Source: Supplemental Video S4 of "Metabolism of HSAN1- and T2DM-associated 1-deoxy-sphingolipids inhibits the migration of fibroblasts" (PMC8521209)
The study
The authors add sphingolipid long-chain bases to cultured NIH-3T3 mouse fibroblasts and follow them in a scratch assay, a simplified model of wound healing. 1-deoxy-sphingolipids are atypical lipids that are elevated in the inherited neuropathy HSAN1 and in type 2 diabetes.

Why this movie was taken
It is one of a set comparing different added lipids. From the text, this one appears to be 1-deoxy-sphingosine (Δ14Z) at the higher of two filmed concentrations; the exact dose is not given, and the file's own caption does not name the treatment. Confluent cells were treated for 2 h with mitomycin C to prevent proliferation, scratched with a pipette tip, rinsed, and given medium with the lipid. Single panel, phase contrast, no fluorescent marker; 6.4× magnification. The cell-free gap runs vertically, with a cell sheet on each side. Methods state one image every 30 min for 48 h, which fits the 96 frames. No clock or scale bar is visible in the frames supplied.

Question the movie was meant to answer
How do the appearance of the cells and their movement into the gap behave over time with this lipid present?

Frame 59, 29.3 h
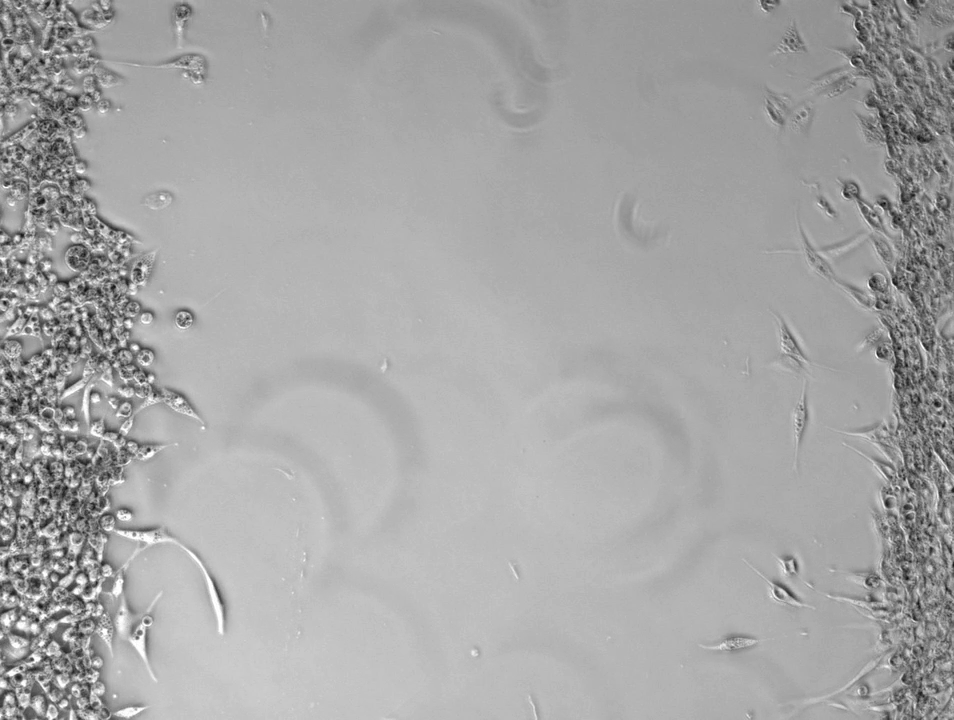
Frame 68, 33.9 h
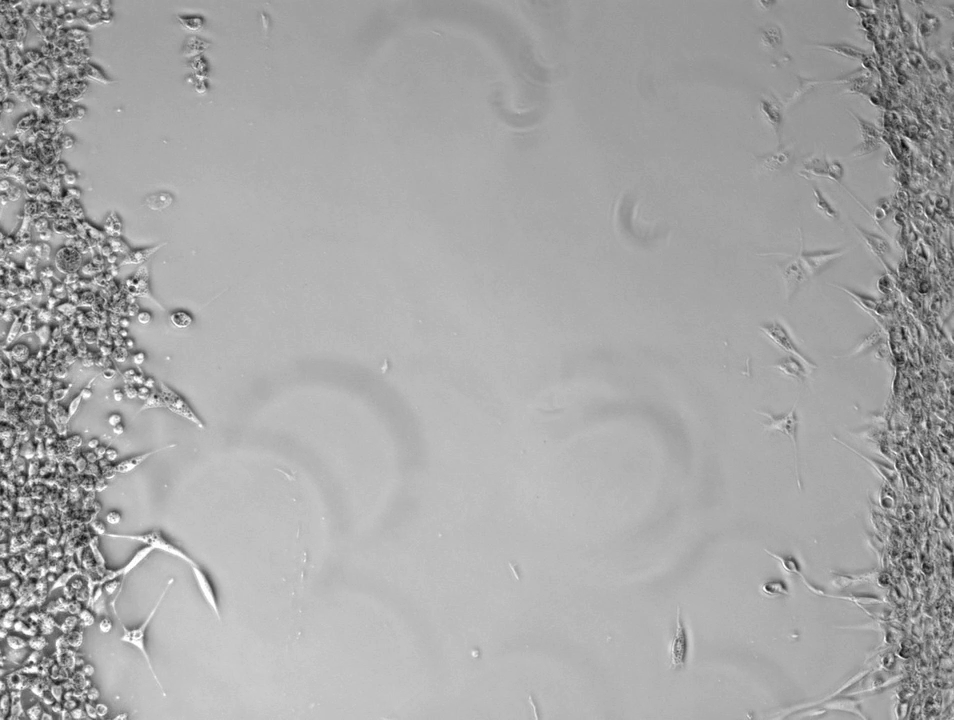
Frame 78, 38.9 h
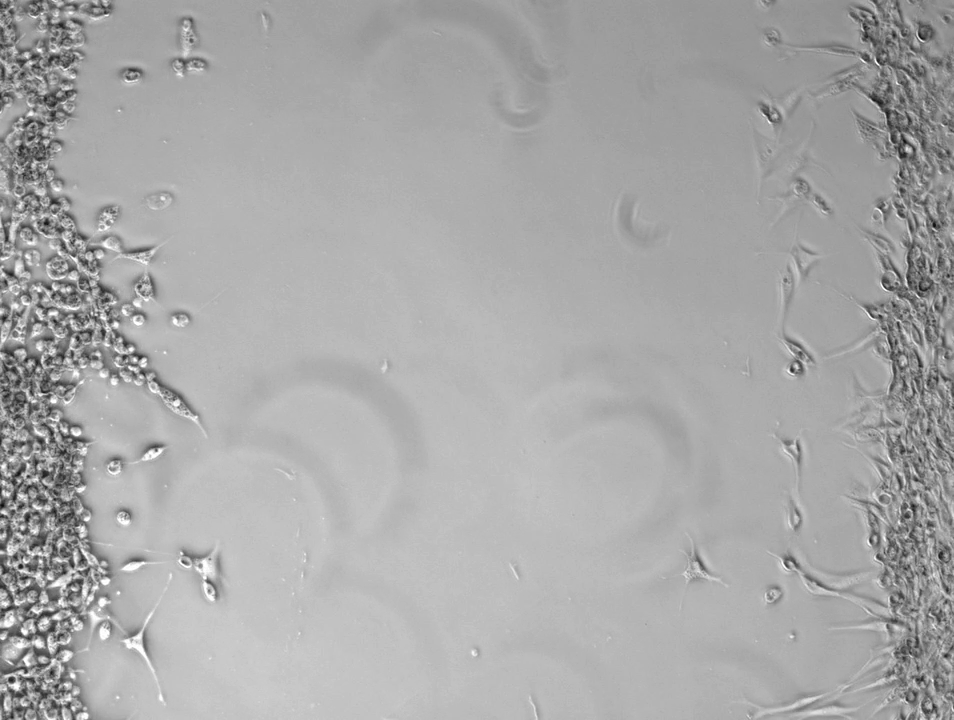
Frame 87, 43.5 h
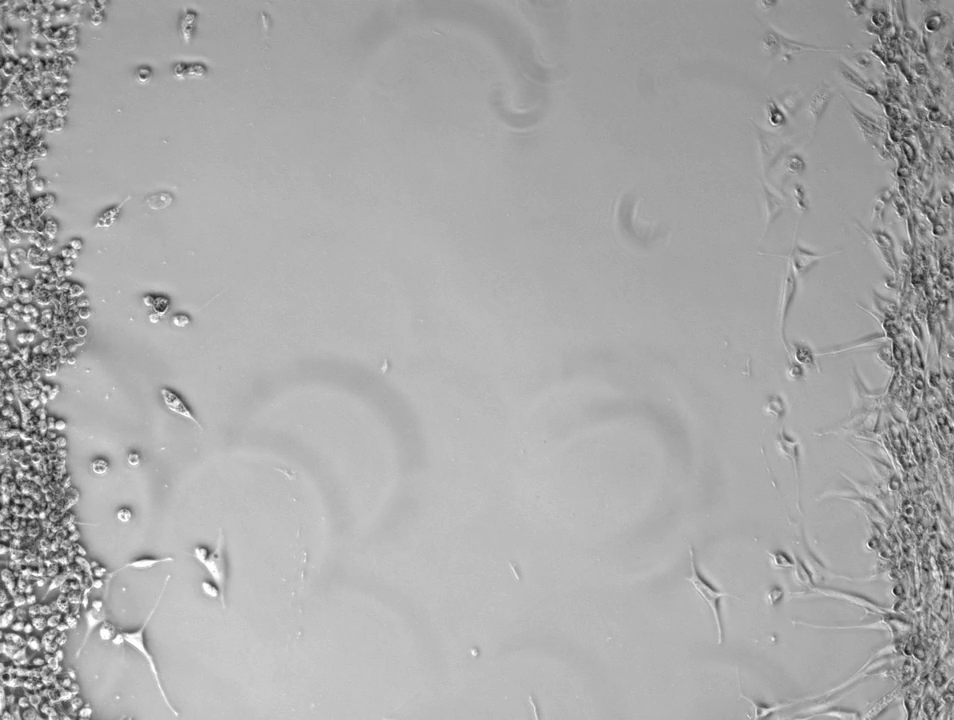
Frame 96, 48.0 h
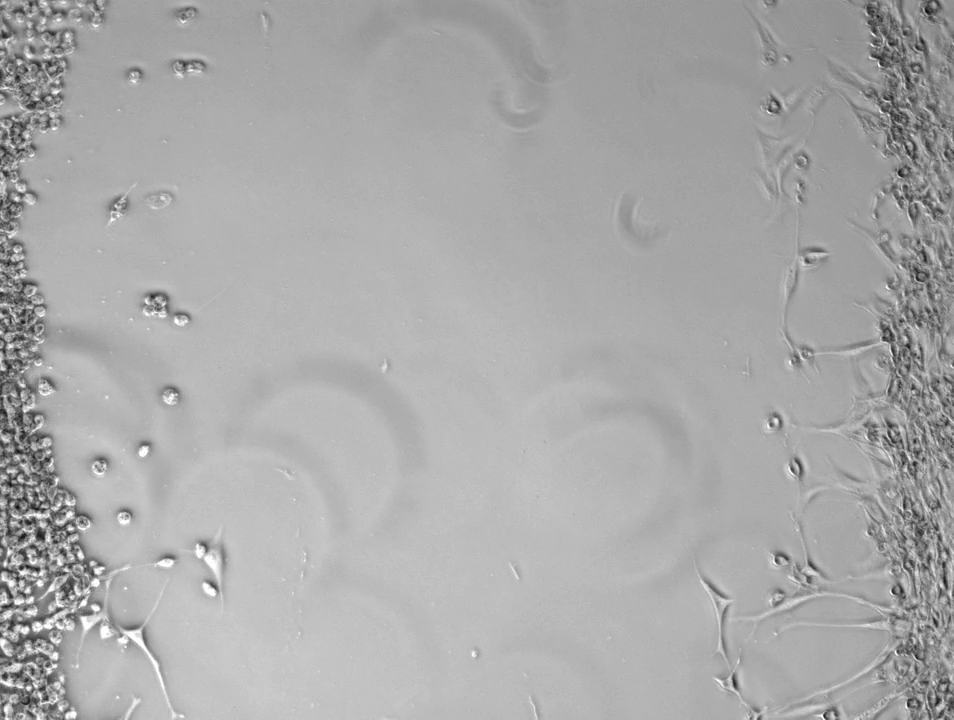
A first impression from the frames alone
The rounded, apparently failing sheet snaps back as a linked unit, twice. Frames: the chain persists for hours, then between 43.0 and 43.5 h it and the neighbouring bulge recoil together, leaving single cells behind; a further stretch of rim retreats within one frame interval at 45.0-45.5 h, as recorded in the earlier notes. Knowledge: fast recoil needs stored tension and mechanical coupling. Inference: cells that look like separate balls still hold junctions or shared matrix and pull together, so detachment spreads like peeling or dewetting of a contractile layer. A medium or stage disturbance could have triggered the releases.

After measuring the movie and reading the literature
Rounded cell sheet still pulls back together
In one culture two days after a lipid was added, an edge of a fibroblast sheet whose cells look like separate balls jumped backwards as a connected piece twice, which suggests that the rounded cells were still joined and under tension.

First the limits. This is one rim of one well at one image per 30 min, with no inhibitor, junction marker, force measurement or viability test. Mechanism, spreading and dependence on the lipid are untested.

What is seen: in 2 of 2 named intervals the edge of a sheet of ball-like fibroblasts moves back as a coherent piece. At 43.0-43.5 h (frames 86-87) a beaded chain leading to a spindle cell disappears and the bulge behind it retracts. Movement falls from roughly 40-50 px at the tip (low-confidence match) to 24 and 10 px at the rim and 2-4 px inside; the spindle cell stays. At 45.0-45.5 h (frames 90-91) about 110 px of tracked rim moves 15-21 px with its cells recognisable, while the rim below moves 4-6 px. So at least in that step cells moved and were not lost.

The image did not jump: the gap shifts by at most 0.1 px, the opposite rim by 0.3 px, and 0 of 306 and 0 of 323 right-rim blocks jump.

What speaks against a tidy story: 86->87 barely stands out in block matching (7% against up to 4%) and is missed by a sparser grid. A third step of equal coherence occurs at 84->85, weaker ones at 70->71 and 91->92, and a 4-block flag appears on the right rim at 47->48. A thread is lost in only 1 of the 3 main steps, and whether it broke before or because of the recoil is unknown. Loose cells contracted and one moved 5 px during 86->87, so a disturbance as trigger stays possible.

Other movies: no clear repeat in 5 of 5; one uninspected flag in 1-deoxysphinganine; none in vehicle or low-dose 1-deoxysphingosine. These negatives are weak, because the detector mostly missed early tearing plain to the eye with sphinganine and sphingosine. Specificity is not shown.

The paper cites the movie for vacuoles and stopped migration and plots late net area loss at high dose, without recoil. Figures 1-4 were viewed; supplementary figures only by caption.

Edge-first peeling and contraction of pinned NIH-3T3 sheets is known (PMC13274700), as is contractility-driven rounding after partial de-adhesion (PMC10165398). What remains new is small: the same behaviour in a rounded, lipid-treated sheet, in steps. It is a caution that late 'migration' loss can include retraction.

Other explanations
1. Stage or focus jump: excluded for both steps. 
2. Medium flow or vibration as trigger: about 10%. Against: gap and right rim still; loose cell and debris still in 90->91. For: isolated cells contract and one moves 5 px during 86->87; healthy dense NIH-3T3 sheets are known to peel after such disturbance. 
3. Cells lost by floating off: excluded for 90->91; about 15% for part of the 86->87 chain, whose cells are not all identified. 
4. Independent backward crawling: <5%; steps of 10-50 px against 1-4 px per frame creep. 
5. Contraction of the off-frame sheet rather than local release: cannot be separated for 90->91. 
6. Spreading like peeling or dewetting: not testable at 30 min. 
Tests still needed and not possible here: minute-scale imaging, blebbistatin or ROCK inhibitor, cadherin and fibronectin staining, traction force, viability, replicate wells.

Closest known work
Nearest, opened: PMC13274700. Very dense NIH-3T3 sheets spontaneously peel from PDMS from the edges, contract, and can stay pinned at anchored cells; disturbance triggers it. Same: cell line, edge-first, coherent, tensed, pinned. Differs: over-confluent cells, no added lipid described in the passages read, mechanically cut edges, whole-sheet peel. Left as new: the same behaviour in a rounded, lipid-treated sheet, in small steps, in one well. 
Opened: PMC10165398. Partial de-adhesion drives ROCK-dependent rounding and more de-adhesion in single HeLa cells; no sheet. 
Abstracts only: PMC6398478 and PMC8786814, contractility-driven monolayer detachment and wetting theory; PMC8918985, poorly adherent cells bridging leaders and followers. 
Searches on 1-deoxy lipids and adhesion returned no such report; openly licensed PMC titles and abstracts only.

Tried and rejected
Stage or focus jolt (rejected). Frame differencing: did not single out the events. Sparse block matching: missed 86->87. Area curve: largest drop partly segmentation. cv2 attempt failed, module absent. Ambiguous tracks in a check (several chain, bulge, group and debris points) not used. Dropped on review: that the thread was shown to be what ended the hold in general (1 of 3 steps), and that loose debris was tracked as still in both steps (90->91 only).

